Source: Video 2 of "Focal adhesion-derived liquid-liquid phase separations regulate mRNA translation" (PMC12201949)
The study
The authors express fluorescently tagged p130Cas, an adapter protein of integrin-mediated focal adhesions with long disordered regions, in cultured cells and film where it goes and how it behaves over time.

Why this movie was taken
It is part of the basic description of tagged p130Cas in living cells. A live NIH3T3 mouse fibroblast, transiently transfected with EGFP-p130Cas and freshly plated on a fibronectin-coated glass-bottom dish, is imaged by spinning-disk confocal microscopy. No drug is mentioned. Single panel, one channel: the colours code EGFP-p130Cas intensity, from black/blue (low) to yellow/white (high). The view is a small region, 100 by 100 pixels. The clock at the top is in minutes and runs from 0.0 to 133.0 min; frame interval 30 s. The file has about 267 distinct images among 534 frames, so images appear to be repeated. The white bar at lower right is 10 µm.

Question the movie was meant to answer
How is EGFP-p130Cas distributed in this part of the cell, and does its distribution change over time, and if so how?

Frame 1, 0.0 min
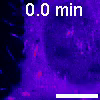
P130Cas is an adapter protein with no enzymatic activity of its own. In other work it docks at integrin adhesions through its SH3 and C-terminal domains, binding partners such as FAK, while Src-family kinases phosphorylate its long disordered substrate domain, which then recruits Crk and drives Rac activation, spreading and migration. Here a fibroblast is engaging fibronectin through its integrins, and the EGFP tag reports where p130Cas is concentrated, not whether it is phosphorylated. The movie asks how p130Cas divides between soluble and locally concentrated pools, and whether that division shifts over about two hours.

At the start, most p130Cas is spread through the cytoplasm as a fairly even haze. It is sparser in a large rounded area, more than 10 µm across, that is probably the nucleus, although faint clusters over it suggest adhesions or cytoplasm beneath. Against this haze, p130Cas is modestly enriched in a few bodies about 1 µm in size. Elongated ones near the cell margin fit focal adhesions, whereas a compact one deeper in the cytoplasm could be an adhesion seen end-on, a vesicle or a protein-rich assembly; one frame cannot separate these. Thin p130Cas-containing strands beyond the edge are probably filopodia or retraction fibres, showing that the cell has attached to its substrate.

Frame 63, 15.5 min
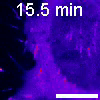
The fibroblast is pulling back part of its margin, while p130Cas-rich adhesions change more slowly and locally. From about 2.5–5 min a rounded bay opens in the edge and deepens to about 3 µm by 15.5 min. The paired elongated adhesion beside it hardly moves, so the margin now lies against it. This fits actomyosin tension drawing in membrane between anchored sites, with the adhesion resisting, although neither force nor myosin is imaged. Thin p130Cas-containing strands remain outside the receding edge, favouring retraction fibres over newly extended filopodia. The nucleus also shifts 1–2 µm away from this margin.

The compact body deeper in the cell becomes narrower, longer and roughly parallel to the paired adhesion, which makes an adhesion more likely than a vesicle. Streaks over the nuclear area become more distinct and share that orientation, probably ventral adhesions beneath the nucleus. The cytoplasmic p130Cas haze persists, so there is no wholesale shift between pools yet.

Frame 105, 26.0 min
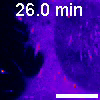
The fibroblast keeps retracting this margin around adhesions that stay nearly fixed to the fibronectin, so the edge becomes scalloped between anchor points. The bay deepens by about another 2 µm, faster than the nucleus shifts (about 1 µm), so the cytoplasm between them narrows. The paired adhesion moves less than 1 µm and ends on a small spur of membrane. The once-deeper body stays put until the edge reaches it at around 19–20 min. Holding position while the margin sweeps in confirms that it behaves like a substrate-anchored adhesion rather than a vesicle. Its p130Cas then dims by 26 min, perhaps early disassembly, though a dim signal alone cannot show that.

Beneath the nucleus, p130Cas streaks become more numerous and distinct, and some extend or shift along their shared axis. This suggests ventral adhesions are assembling or sliding under aligned tension, although focus could contribute. Outside the cell, a compact p130Cas spot brightens, possibly an adhesion retained on a retraction fibre. Most p130Cas remains diffuse.

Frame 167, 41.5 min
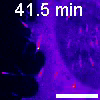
The fibroblast now retracts mainly at a neighbouring stretch of margin, while the first bay nearly stalls. From about 28 min a second bay opens and draws the edge in by roughly 3 µm, about 2 µm of it after 31 min, leaving a cusp at the adhesion the edge had reached earlier. That adhesion still holds; its p130Cas keeps falling to about 30 min, then recovers to its early level, which weakens my earlier suggestion of disassembly. A thin fibre now joins the cusp to the outlying p130Cas spot, supporting an adhesion at the end of a retraction fibre.

The paired adhesion gains a little p130Cas between about 31 and 39 min, plausibly reinforcing under rising load; a very bright point then builds at its outer end from about 39.5 min and may be brief. Further along the margin, another adhesion elongates, then slides inward by 1–2 µm, mostly after 36 min, while its smaller neighbour fades. Some streaks beneath the nucleus also shift along their axis. p130Cas thus redistributes locally among adhesions, with its cytoplasmic haze persisting.

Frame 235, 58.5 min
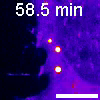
The fibroblast is now concentrating p130Cas into compact, rounded bodies that arise at or beside adhesions and then leave them. The bright point I called possibly brief was probably the first sign. At 44 min that point dims as a small one appears about 1 µm away, which travels some 2.5 µm inward within a minute and grows into the upper of two bodies. The lower one appears beside the inner end of a cytoplasmic adhesion at 43.5 min. By 47 min both are about 1 µm wide and rounded. Further points on the paired adhesion draw together, and one body leaves it at about 49–50 min, moving inward by 2–3 µm. It touches the upper body at 55 min, but the two separate again without fusing.

Roundness and rapid growth fit condensates formed by multivalent binding through p130Cas's disordered regions, though vesicles or solid aggregates remain possible. The paired adhesion and the streaks beneath the nucleus lose p130Cas by 58.5 min, suggesting disassembly or transfer, with focus a possible contributor. The haze persists, so soluble p130Cas could also supply the bodies. Meanwhile, the second bay retracts another 2–3 µm.

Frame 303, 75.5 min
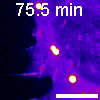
The fibroblast has switched from retracting to protruding in the first bay, while its p130Cas bodies persist and travel. Cytoplasm starts filling the bay at about 69.5 min and advances roughly 3 µm by 75.5 min. Its weak p130Cas haze fits a thin lamella, probably driven by actin polymerization, and the fibre at the cusp thickens. The neighbouring bay retracts only about 1 µm more.

The two upper bodies touch from about 62 to 67 min, part, touch again intermittently, and stay joined only from 72.5 min; at 75.5 min they still form a dumbbell. Parting after such contacts suggests that they lay at different depths or met without merging, perhaps held apart by a barrier. The latest dumbbell could be slow coalescence or mere adherence; display saturation hides the junction. The smaller body grows, possibly from soluble p130Cas. The lower body widens from about 1.4 to 1.7 µm and moves about 4 µm inward, and a fourth enters from elsewhere in the cell.

The cusp adhesion regains p130Cas, and small streaks appear inward of it from about 64 min, so shedding bodies has not depleted the supply for adhesions.

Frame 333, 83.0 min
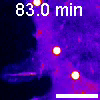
The fibroblast's two touching p130Cas bodies merge: still a dumbbell at 76.0 min, they are a single larger sphere at 76.5 min and stay so to 83 min. The sphere is about 1.7 µm wide, close to what the pair's combined volumes would give. Lasting fusion with rounding within one 30 s interval favours liquid-like condensates, whose surface tension minimises area, over solid aggregates. Vesicle fusion is not formally excluded, and display saturation hides internal mixing. Slow, gel-like coalescence now looks unlikely; after several contacts that failed, the last unbroken one lasted about 3.5 min before merging, so a barrier or separation in depth probably had to be overcome. The lower body keeps drifting about 1 µm toward the nucleus.

Meanwhile, the cell spreads a very thin lamella along and around the cusp fibre, advancing several micrometres, mostly from 77 min. Its faint p130Cas haze fits low cytoplasmic volume. The rod along the fibre gains p130Cas until about 81 min and lies inside the new lamella, so the protrusion probably uses this adhesion as an anchor and track, with actin polymerization pushing the membrane. Small p130Cas clusters also appear within the lamella, possibly nascent adhesions.

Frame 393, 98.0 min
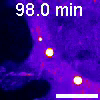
The fibroblast makes another p130Cas body while protruding, so new bodies do not appear only during retraction. By 85.5 min a small bright point arises at the margin, beside an existing p130Cas cluster, and brightens by 88 min. From about 90.5 to 95 min it is dim as a faint point works inward, perhaps out of focus or partly shrinking; a bright point reappears about 2.5 µm from the start at 95.5 min, drifts back outward by about 1 µm and reaches 0.7–0.9 µm, rounded, by 98 min. If these are one body, as the faint track suggests, this again fits local nucleation at or near an adhesion, then detachment and growth, although an endocytic origin is not excluded. The neighbouring cluster persists, so the body did not consume it.

The merged body stays spherical as it drifts about 1.7 µm toward the margin, mostly before 91 min, whereas the lower one shifts about 1 µm toward the cell interior. They therefore share no single inward flow. Both widen by roughly 0.15 µm, so growth continues without fusion.

The first-bay margin advances about 1 µm and the fibre's lamella broadens. Its p130Cas-rich rod thins and fragments, suggesting adhesion remodelling as new membrane spreads.

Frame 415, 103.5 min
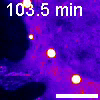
The fibroblast's p130Cas bodies remain mobile and separate, and the newest one travels back to the margin rather than joining other bodies. It moves about 1.3 µm to the edge of the neighbouring p130Cas cluster by 100.5 min, pauses briefly, then goes about 2 µm outward to reach the edge by 103.5 min. It stays close to 1 µm and round, and the cluster persists, so touching an adhesion does not dissolve or absorb it. Such changes of direction fit confined cytoplasmic flow or intermittent cytoskeletal contact better than steady transport, though neither is imaged.

The large body further along the margin, which had slipped out of view just before 98 min, returns from 99 min and is probably the same one. Another body appears briefly at about 102 min on the cell-interior side, so bodies also occur beyond this field. The two established spheres end within about 0.5 µm of where they started, though the merged one makes a brief excursion, and barely change size, suggesting slow growth.

The second bay, earlier retracting, now fills by about 1 µm, and the first-bay edge advances by nearly as much, so protrusion is spreading along the margin. Between the large bodies, p130Cas flecks become more numerous, perhaps new adhesions, though thickness or focus could contribute.

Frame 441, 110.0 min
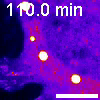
The fibroblast keeps advancing its margin past the p130Cas bodies, which move independently. The first-bay edge advances about 1 µm, yet the smallest body is not carried forward. It slides a little over 1 µm along the edge by about 105 min, partly reverses late and ends up inside the lamella, so it was probably not attached to the leading edge. Its brightness holds and it widens slightly, so it is not dissolving.

The merged sphere moves about 2 µm toward the margin, but with a detour toward the nucleus around 107.5–109 min, while the lower sphere wanders about 0.5 µm and returns. Such reversals again argue against one steady flow. All bodies stay round and separate, and the two spheres reach about 2.1–2.2 µm, still growing slowly, probably from the soluble pool.

The lamella's p130Cas haze and small aligned flecks strengthen near the first bay, plausibly through thickening and new adhesions. The rod on the cusp fibre shortens and fragments further, leaving a bright point that could be a remnant or a nascent body.

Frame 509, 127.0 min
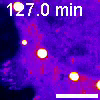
The fibroblast replaces the old adhesion along the cusp fibre with many smaller ones while it keeps spreading. The p130Cas-rich rod fades quickly, becoming indistinct by about 112–114 min, and its bright point is gone by about 112 min, which favours an adhesion remnant over a nascent body. Short, oblique p130Cas clusters farther out persist and strengthen, most clearly after about 120 min, probably young adhesions engaging fibronectin. A small spot at the lamella's base holds position, fitting a substrate anchor. The first-bay margin advances about 1 µm and the second bay fills by roughly 2 µm.

The smallest p130Cas body moves about 2 µm toward the margin, mostly before 115.5 min, then wanders beside it. Its total signal rises by about a quarter by 115 min and then levels off, so it grows rather than dissolves. The two large spheres shift less than 1 µm overall; the merged one widens from about 2.1 to 2.3 µm while the lower one stays near 2.2 µm. Another body enters from the cell interior. None fuse or disperse, so these probable condensates persist while adhesions turn over, alongside a cytoplasmic p130Cas pool.

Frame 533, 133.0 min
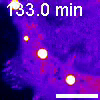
The fibroblast's protrusion has nearly stalled while its p130Cas bodies keep wandering. Both bay margins advance by no more than about 0.5 µm. In the thin lamella, one p130Cas cluster stays in place throughout, fitting an adhesion anchored to fibronectin, while several neighbours fade or rearrange within minutes, probably young adhesions turning over.

The lower sphere moves about 1.4 µm by 129 min, then hardly moves. It looks slightly oval at 127 min, just as it sets off, and round from 127.5 min; similar single-frame ovals occurred earlier in both spheres, so motion during exposure is a likelier cause than lasting deformation, and this adds little evidence on fluidity. The smallest body slides about 1 µm along the margin and wanders, the merged sphere stays put, and another leaves the field. None visibly fuse or dissolve.

Over the whole movie, p130Cas thus goes from haze plus adhesions to haze, remodelling adhesions and persistent, slowly enlarging round bodies, probably condensates. EGFP-p130Cas overexpression may favour them, and without recovery or composition data their liquid nature remains an inference.

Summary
P130Cas is an integrin-adhesion adapter that, in other work, carries signals from focal adhesions to Crk and Rac. In this fibroblast on fibronectin it begins as a cytoplasmic haze plus modestly enriched adhesions. From 2.5 to about 60 min the cell retracts this margin in two bays between anchored adhesions, probably under actomyosin tension. p130Cas meanwhile redistributes among margin adhesions and streaks beneath the nucleus.

Bright points appear at or beside adhesions around 39.5–44 min, round up to about 1 µm by 47 min and move away. Two bodies touch and part repeatedly from 55 min, stay joined from 72.5 min and fuse into one sphere between 76.0 and 76.5 min. Another forms beside a margin adhesion from about 85.5 min. The large spheres grow to about 2.2–2.3 µm.

The margin protrudes again from about 69.5 min and nearly stalls by 133 min. An old adhesion along a fibre is replaced by small clusters in the new lamella, while the round bodies wander and persist. They are probably condensates, built by multivalent binding through p130Cas's disordered regions and partners; purified phosphorylated p130Cas phase-separates with Nck and N-WASP in other work [PMC8791637].

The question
EGFP-p130Cas occupies three places: diffuse cytoplasm, elongated adhesions and, later, bright round bodies. Its distribution clearly changes. At 0.0 min there is haze with weak adhesions; at 41.5 min adhesions and streaks are distinct, and one carries a bright point; at 83.0, 103.5 and 133.0 min round bodies dominate the local signal while haze and small adhesions remain. Some bodies arise at adhesions, detach, grow, move and fuse, and none clearly dissolves, although the newest was nearly lost from view at 90.5–95 min.

The movie answers the descriptive question clearly for this region of one cell. It answers only partly what the bodies are: roundness and fusion favour liquid-like condensates, but composition and molecular exchange are not measured, and overexpression may contribute.

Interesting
1. Two bodies met and parted several times over about 20 min, then merged within 30 s after a last unbroken contact of about 3.5 min. A surface barrier, or separation in depth, could explain the failed contacts. I am confident of the timing, less so of the cause. Fast three-dimensional imaging, photobleaching and a membrane dye would test this and exclude vesicles.

2. The two large spheres widen: the merged one from about 1.7 to 2.3 µm between 77 and 133 min, the lower one from 1.4 to 2.2 µm between 60 and 110 min, then little more. The haze does not fall and even strengthens. Rising expression after transfection could feed both. I am fairly confident of the growth, which does not depend on the brightness cut-off, but not of its source, since focus and cell thickness also affect the haze. Unsaturated volume measurements, translation block and endogenously tagged p130Cas would help.

3. Bodies appeared during both retraction and protrusion, at or near adhesions. Adhesions may locally concentrate or phosphorylate p130Cas and so nucleate them. I am moderately sure of the location, not of the mechanism. In a companion movie from the same study, similar bodies also carry tagged paxillin, which fits an origin in adhesion material. Src or FAK inhibition, phosphosite or adhesion-targeting mutants, and plating on polylysine could test the mechanism.

